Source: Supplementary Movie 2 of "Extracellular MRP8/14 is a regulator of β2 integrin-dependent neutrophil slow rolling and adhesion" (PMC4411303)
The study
The authors ask how the secreted myeloid protein complex MRP8/14 and its receptor TLR4 affect neutrophil behaviour on inflamed vessel walls, using release assays, flow chambers and intravital microscopy in mice.

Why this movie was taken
It is the TLR4-blocked member of a pair; Supplementary Movie 1 is the isotype antibody (rat IgG2b) + PTx control. A wild-type C57BL/6 mouse was pretreated with TLR4-blocking antibody 1A6 plus pertussis toxin (PTx, which blocks Gαi-coupled chemokine receptor signalling). TNF-α was applied to the scrotum 1 h later, and the cremaster muscle was dissected after 2 h and imaged live (x20 water immersion objective, CCD camera). The vessels studied are postcapillary venules, 20 to 40 µm in diameter. Single grey-scale panel; no fluorescent marker is mentioned. The caption gives 2 min of recording at 25 frames/s, but the printed clock in this file runs from 11:39:07 to 11:39:17, about 10 s. No scale bar.

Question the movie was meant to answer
How do leukocytes behave in a TNF-α-stimulated venule, and how many are attached to its wall, when TLR4 and Gαi signalling are both blocked?

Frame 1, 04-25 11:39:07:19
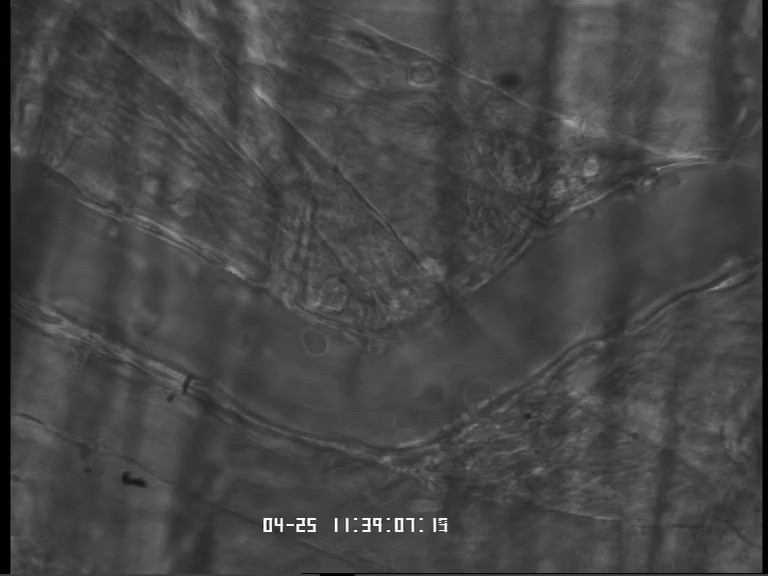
The system is a TNF-α-inflamed postcapillary venule in cremaster muscle, where endothelium captures leukocytes from flowing blood. In TNF-α-treated venules generally, endothelial cells display E- and P-selectin and ICAM-1. Neutrophils roll on the selectins, and then β2 integrins such as LFA-1 are activated to slow and arrest them. Chemokine receptors drive arrest through Gαi, but binding to E-selectin can also activate integrins without it. PTx removes the Gαi route, so antibody 1A6 tests whether the remaining slow rolling and adhesion need TLR4, possibly through MRP8/14 released by the neutrophils themselves.

At this moment the venule wall already holds several candidate leukocytes, few of them sharply in focus. The endothelium and its surrounding sheath form continuous refractile borders around a wide, curving lumen about five leukocyte diameters across, blurred probably because red cells are streaming through it. One round cell, probably a leukocyte, lies near the wall on the inside of the bend with a smaller profile just beyond it; three round cells, one of them darker, sit near the opposite wall, several small ones line the inner wall farther along, and blurred bodies lie in the straight stretch on the other side of the bend. The large rounded profile just outside the inner wall appears to be in the tissue, and its identity is uncertain. A single frame cannot separate rolling from firm adhesion, or show the flow direction; that depends on which cells move next.

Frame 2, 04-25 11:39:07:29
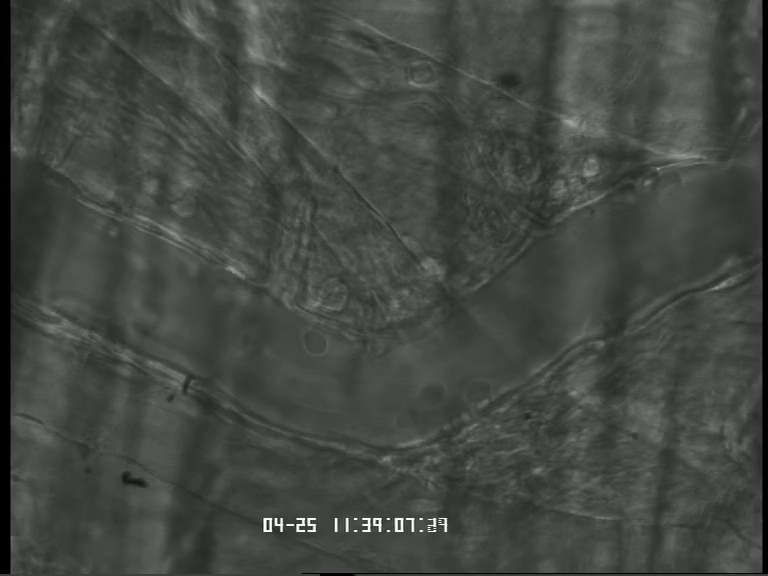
The leukocytes in the venule are held by its endothelium, with no visible displacement over about 0.04 s. The round cell inside the bend, the round cells near the opposite wall and those farther along all keep their places. Blood in venules this size typically travels at around a millimetre per second, so a freely carried cell would have moved several cell diameters. These cells are therefore probably bonded to endothelium, and those that appear to lie within the lumen may sit on the vessel's upper or lower wall, seen in projection.

The type of bond remains open. A neutrophil rolling slowly on E-selectin, with LFA-1 engaging ICAM-1, typically moves a few micrometres per second, so it would shift by only a small fraction of a micrometre here and look arrested. Stillness this brief does not show integrin-mediated arrest, nor any effect of blocking TLR4.

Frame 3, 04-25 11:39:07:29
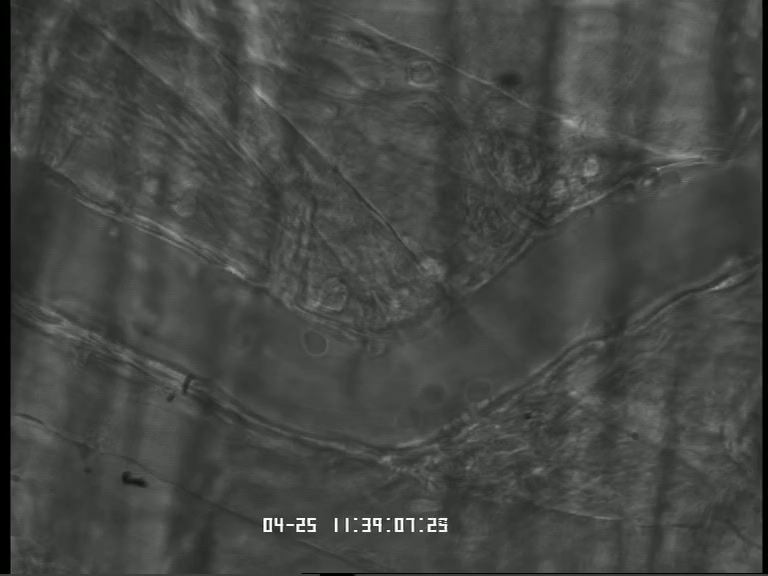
The venular endothelium still holds the same leukocytes, with no visible displacement or shape change: the round cell inside the bend, its smaller neighbour and the round cells near the opposite wall all keep their places. This adds a little support to the view that they are bonded to the wall rather than carried by the blood, but over another few hundredths of a second a cell rolling slowly on E-selectin would still look equally still.

No leukocyte visibly arrives or detaches, so this interval gives no rolling speed and does not show whether blocking TLR4 and Gαi changes adhesion. That needs seconds of tracking and comparison with the isotype + PTx control.

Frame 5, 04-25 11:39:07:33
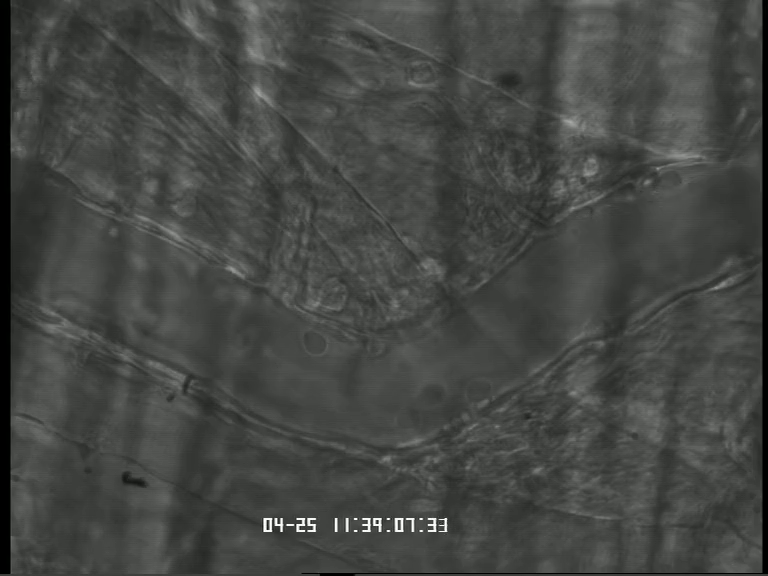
The venular endothelium keeps hold of the same leukocytes: the round cell inside the bend and the round cells near the opposite wall show no resolvable displacement. The cluster farther along the inner wall also stays put, and its slightly clearer outlines do not establish a new arrival.

About 0.16 s has now passed since the first note, which bears on the type of bond. Fast selectin-only rolling, often tens of micrometres per second in venules without TNF-α, would carry a cell several micrometres in this time, a sizeable part of its diameter. These cells are therefore probably rolling slowly or firmly adherent. Slow rolling would cover less than about a micrometre, so the two remain inseparable, and the effect of TLR4 blockade remains untested.

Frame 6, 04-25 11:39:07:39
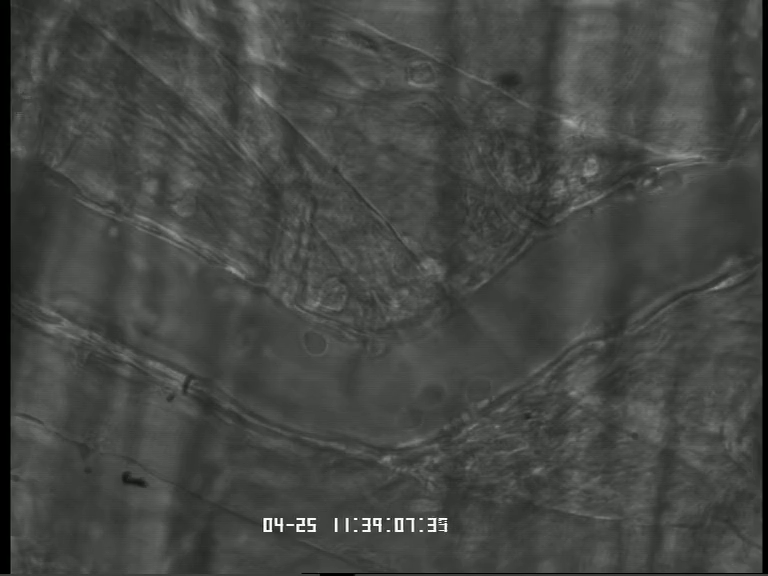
The leukocytes remain held by the venular endothelium, with no resolvable displacement or shape change. The round cell inside the bend and the faint round cells near the opposite wall keep their places, so their attachment has now lasted just under 0.2 s since the first note. Fast selectin-only rolling is therefore a little less likely for these cells. Slow rolling at a few micrometres per second would still cover only about a micrometre or less, so it cannot be told from integrin-mediated arrest.

The cluster farther along the inner wall has lost the clearer outlines it showed a moment ago. That reversal fits a fluctuation in contrast or focus better than a leukocyte binding and then detaching, and supports not counting it as an arrival. The attached population has not visibly changed, and the interval does not show what TLR4 blockade contributes.

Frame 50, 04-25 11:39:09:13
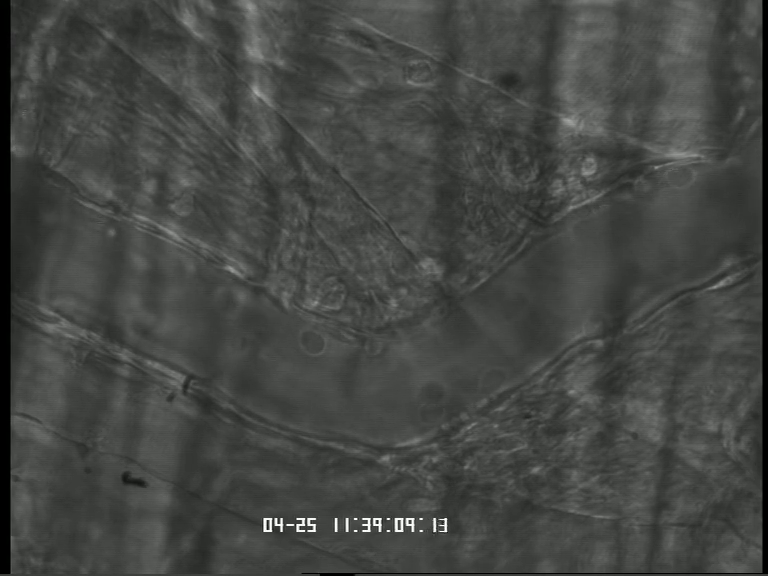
The venular endothelium now holds its leukocytes in two ways: some stay put while several roll slowly, all in the same direction, so blood probably runs from the straight stretch through the bend. Over about 1.75 s, the faint round cell closest to the bend near the outer wall advances about one cell diameter, and the leading one farther along that wall about three quarters of a diameter, both relative to the tissue. For leukocytes 7 to 8 µm across, that is about 4 µm/s. A round cell along the inner wall beyond the bend moves about half a diameter, and blurred profiles in the straight stretch creep toward the bend. Such rolling fits E-selectin bonds braked by transient LFA-1 binding to ICAM-1, a combination known to slow neutrophils (PMC9025114).

The darker cell near the outer wall moves less than a micrometre, so it is paused or rolling very slowly. The round cell inside the bend and its smaller neighbour do not move at all relative to the tissue, which favours firm adhesion for them.

Slow rolling and apparent adhesion can therefore persist under both blockades, though only comparison with the isotype + PTx control can show how far TLR4 blockade reduces either.

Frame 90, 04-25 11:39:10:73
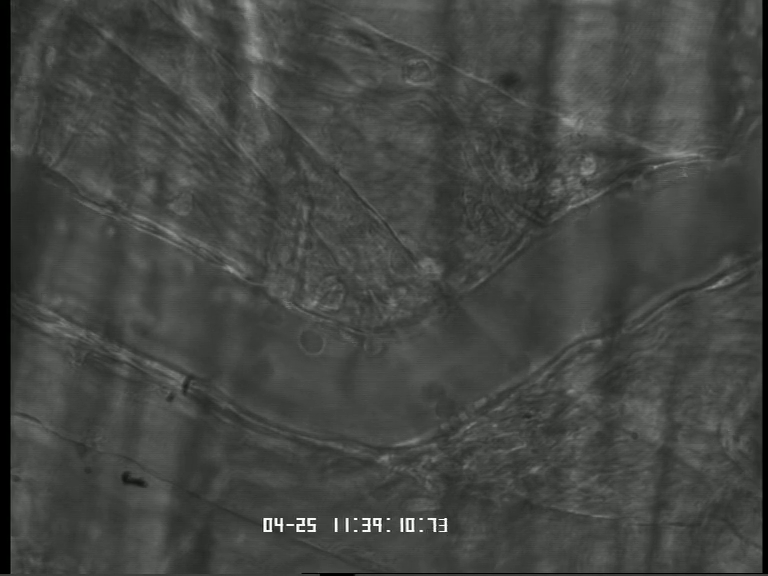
The venular endothelium keeps two leukocytes firmly held at the bend while others roll past. The round cell inside the bend and its smaller neighbour have held their places through about 3.5 s, in which rolling at 2 to 4 µm/s would have moved them a diameter or more, so firm adhesion is the better reading for both. Because PTx should block Gαi, integrin activation through E-selectin is a likely route, though the frames cannot show it.

The faint cell near the outer wall has rolled on at about 4 µm/s and now overlaps the darker cell on its wall side. The darker cell itself creeps by only a fraction of its diameter, so it is a very slow or pausing roller rather than clearly adherent. The leading cell has moved more than a diameter ahead, and the cell along the inner wall beyond the bend has also moved on. On the upstream side, a darker profile has rolled along the inner wall to within about a diameter and a half of the held cell, at roughly 8 µm/s, and blurred round cells in the straight stretch move the same way at about 3 µm/s. The flow therefore keeps delivering slowly rolling cells to a bend where few are arrested.

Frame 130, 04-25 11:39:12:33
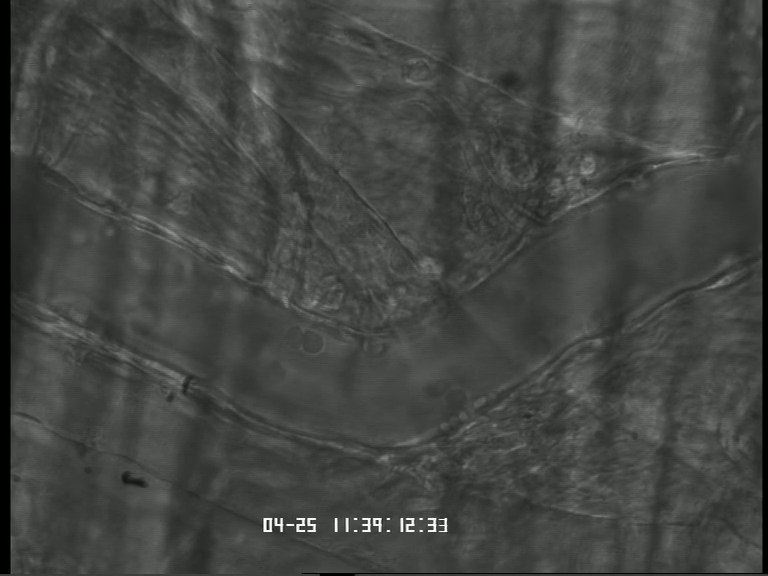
The endothelium inside the bend slows and holds another leukocyte. The cell that had been rolling along the inner wall comes up to the long-held round cell about 0.4 s into this interval and stops against its upstream side, after averaging roughly 7 to 8 µm/s on the way. It then stays there for at least 1 s, moving by no more than about a fifth of its diameter, so it has passed from rolling to a near stop. Contact with the adherent cell may have helped, by blocking its path or through L-selectin binding PSGL-1, but stronger local binding to E-selectin and ICAM-1 is equally possible.

The round cell inside the bend and its smaller neighbour still hold after about 5 s, strengthening the case for firm adhesion. Near the outer wall the faint cell keeps rolling past the darker one, which has itself advanced about half a diameter since the start, so the darker cell is rolling very slowly rather than arrested. The leading cell and the inner-wall cell beyond the bend continue downstream at about 5 µm/s. Rolling and stopping thus continue under both blockades, though one stop gives no rate.

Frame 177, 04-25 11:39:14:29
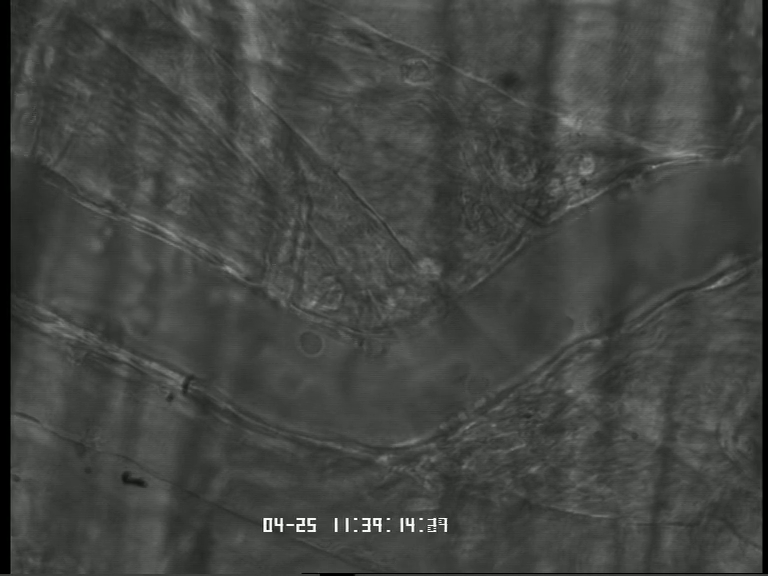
The endothelium inside the bend has not kept its newest leukocyte: the faint cell beside the long-held one fades from that place about 0.2 to 0.5 s into this 1.9 s interval, after staying for a little over 1 s. As it goes, a rolling cell appears about three diameters farther on, just past the smaller adherent neighbour. It is probably the same cell, which let go, skipped along the wall and re-formed bonds, although a fresh capture from the blood is not excluded. It then rolls downstream for about 1.4 s at roughly 10 µm/s and is lost. Its capture was therefore brief, as expected if selectin bonds broke before integrins could arrest it.

The long-held cell has kept its place for about 7 s, which further favours integrin-mediated arrest. Near the outer wall the darker cell has begun to roll properly, advancing about one diameter at roughly 4 µm/s, so it was a paused roller. The faint cell that had caught it up now leads it by a little. The leading cell has rolled on at about 6 µm/s toward a small body on the outer wall farther downstream.

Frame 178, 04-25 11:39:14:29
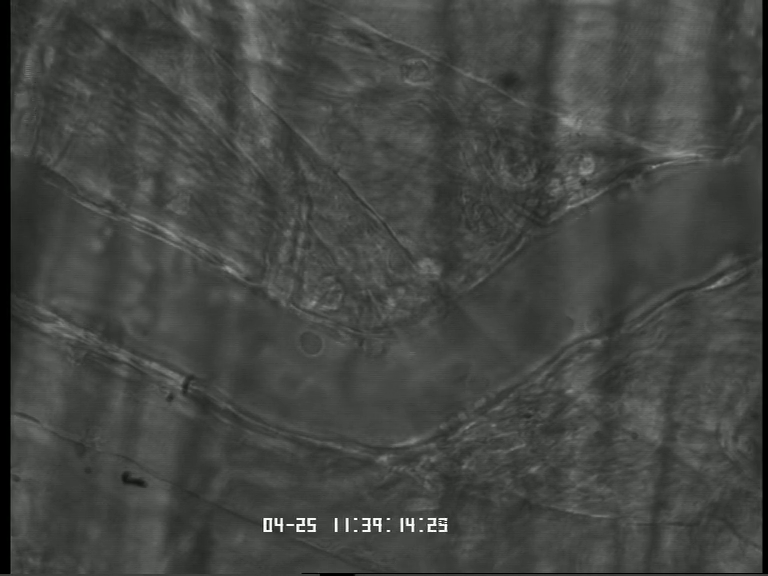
The venular endothelium holds the same leukocytes, with no visible displacement or shape change over a few hundredths of a second. Even a slow roller at 2 to 4 µm/s would cover only about 0.1 to 0.2 µm, so this stillness adds almost nothing to the roughly 7 s already favouring firm adhesion of the cell inside the bend.

The wall beside that cell is still bare, so the newcomer's absence is not a single-frame flicker.

The darker cell and its faint companion near the outer wall keep their places, although their outlines look a little different. Rolling could not change them this quickly, so the difference is in the image rather than the cells, and their recent speed of about 4 µm/s stands. The interval says nothing new about TLR4.

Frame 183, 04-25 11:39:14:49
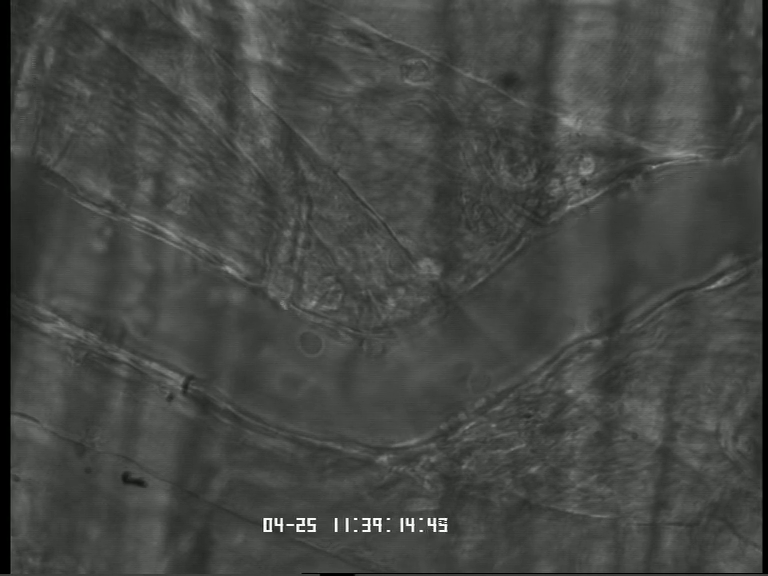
The venular endothelium keeps its attached leukocyte inside the bend, and no cell visibly arrives or leaves during about 0.2 s. This cell holds its place and rounded outline relative to the neighbouring wall, so firm adhesion remains the best reading. However, a slow roller at 2 to 4 µm/s would move less than 1 µm, so the interval adds little.

A blurred round profile between this cell and the outer wall also shows no clear displacement here. Over the preceding 4 s it has crept toward the bend at about 2.5 µm/s, so it is probably a leukocyte rolling slowly on the upper or lower wall, out of focus. The darker cell and its faint companion near the outer wall remain close together.

The wall upstream of the long-held cell stays bare, so the brief newcomer has not been replaced. The effect of TLR4 blockade remains open.

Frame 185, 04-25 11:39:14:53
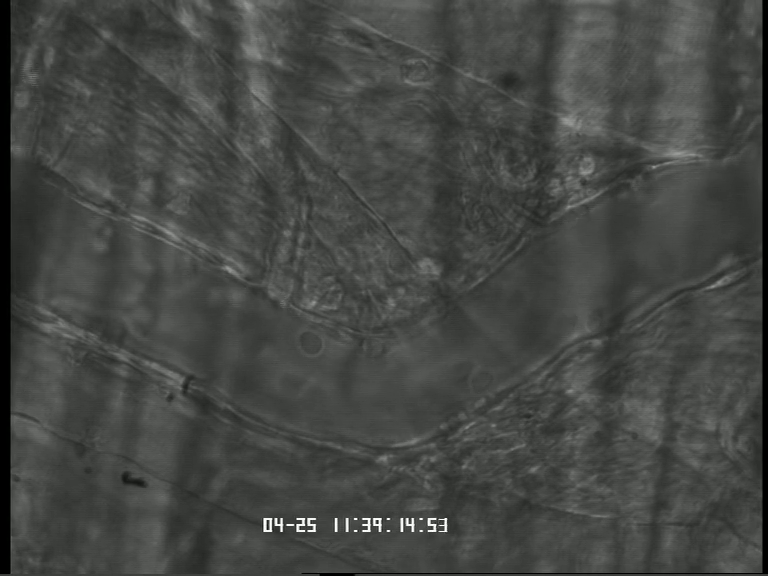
The venular endothelium keeps the same leukocytes in place, with no visible arrival, departure or displacement over roughly 0.04 to 0.08 s. The round cell inside the bend and the faint round profile nearer the outer wall both stay put. Even a slow roller would move only a fraction of a micrometre, so this adds almost nothing on firm adhesion or TLR4.

The long-held cell shows a narrow strip of lumen between its rim and the inner border, so my earlier placement against that side wall was too definite; it is more likely bonded to the upper or lower endothelium nearby. Its outline also remains round. Neutrophils that spread and crawl after arrest usually become elongated, so this cell shows no sign of that step. With PTx present, weak chemokine-driven polarization is a possible reason, but viewing from above and the brief recording could equally hide it.

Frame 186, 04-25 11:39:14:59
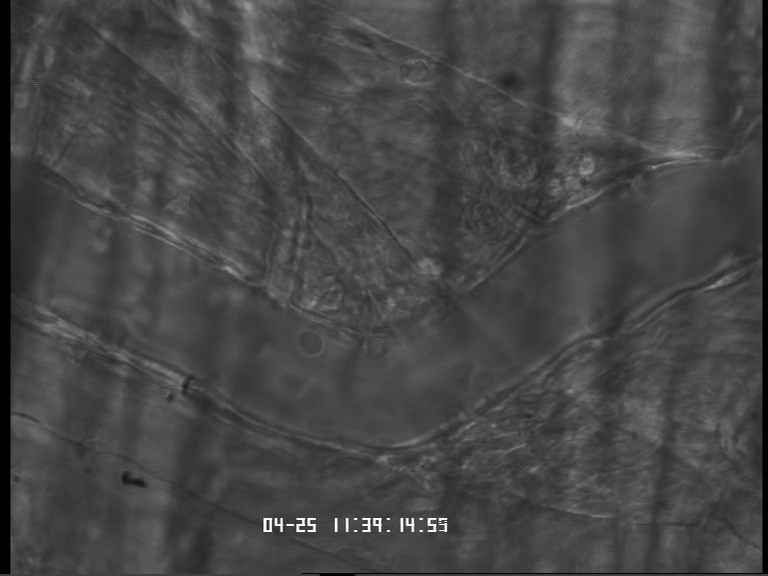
The venular endothelium keeps its leukocytes where they were, with no visible arrival, departure or shape change over about 0.04 to 0.08 s. The long-held round cell at the bend and the fainter profile nearer the outer wall both stay in place. At 2 to 4 µm/s, a slow roller would move at most about 0.3 µm, so this cannot separate rolling from arrest or say anything about TLR4.

Along the straighter stretch upstream of the bend, two small, blurred round profiles close to the inner wall also look still. Over the past several seconds, however, both have advanced toward the bend by more than a diameter, at roughly 3 to 4 µm/s. They are therefore out-of-focus leukocytes rolling slowly on the endothelium, not tissue cells, and they should be counted as rolling rather than adherent.

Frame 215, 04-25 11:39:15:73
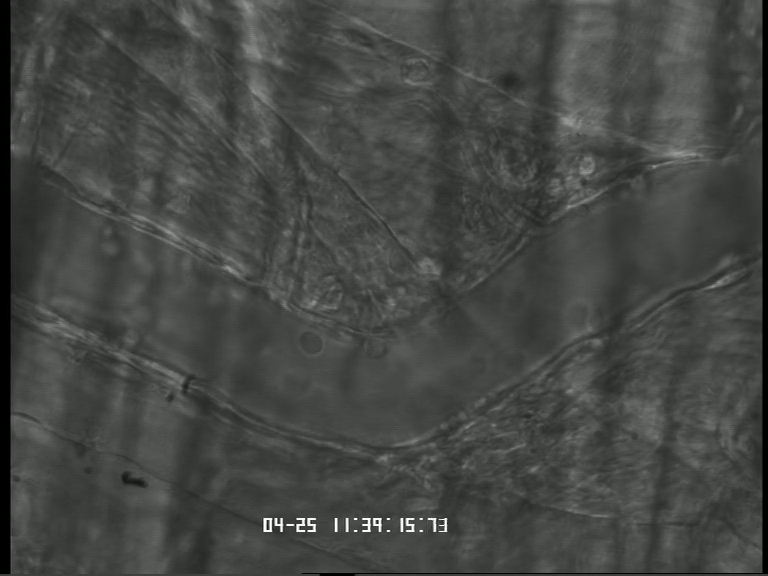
The venular endothelium still holds its attached leukocyte at the bend, now for about 8.5 s. Over the latest 1.1 s this cell shows no displacement relative to the tissue and stays round. A slow roller at 2 to 4 µm/s would have moved more than two cell diameters since the first note, so firm adhesion without visible spreading is well supported. The smaller neighbour also keeps its place.

Along the straighter stretch, the blurred rollers near the inner wall continue toward the bend at about 3 to 5 µm/s.

Beyond the bend, the faint cell that had caught up with the darker one has pulled ahead of it by more than a diameter, averaging about 10 µm/s over this interval. It probably lost some bonds and skipped forward before slowing again. The darker cell follows at about 4 µm/s. The leading cell has slowed to about 2 µm/s beside the small body on the outer wall. Single cells thus change speed within seconds on the same wall, as expected when bonds form and break. How much of the braking TLR4 would have added still needs the control.

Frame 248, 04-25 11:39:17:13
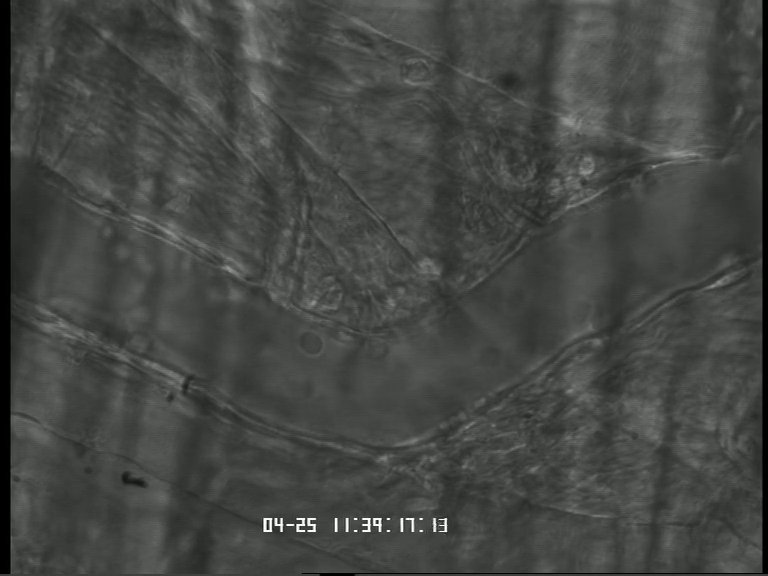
The venular endothelium still holds the round leukocyte at the bend, now for about 10 s. It neither moves relative to the tissue nor loses its round outline, whereas rolling at 2 to 4 µm/s would have carried it 20 to 40 µm. This cell is therefore almost certainly arrested, probably through β2 integrins, without visible spreading. Its smaller neighbour also stays.

The blurred round profile now in the lumen beyond the bend is the darker cell, still rolling downstream at about 4 µm/s; the faint cell ahead of it is barely visible but keeps a similar pace. Farther on, the leading cell has nearly stopped beside the small body on the outer wall. Another leukocyte has come into view along the inner wall beyond the bend, rolling at roughly 9 µm/s, and the blurred rollers in the straight stretch are still approaching.

The bend thus ends with two leukocytes that never moved, among many that rolled slowly past. Some adhesion and much slow rolling survive both blockades, but only the isotype + PTx control can show how much TLR4 blockade removed.

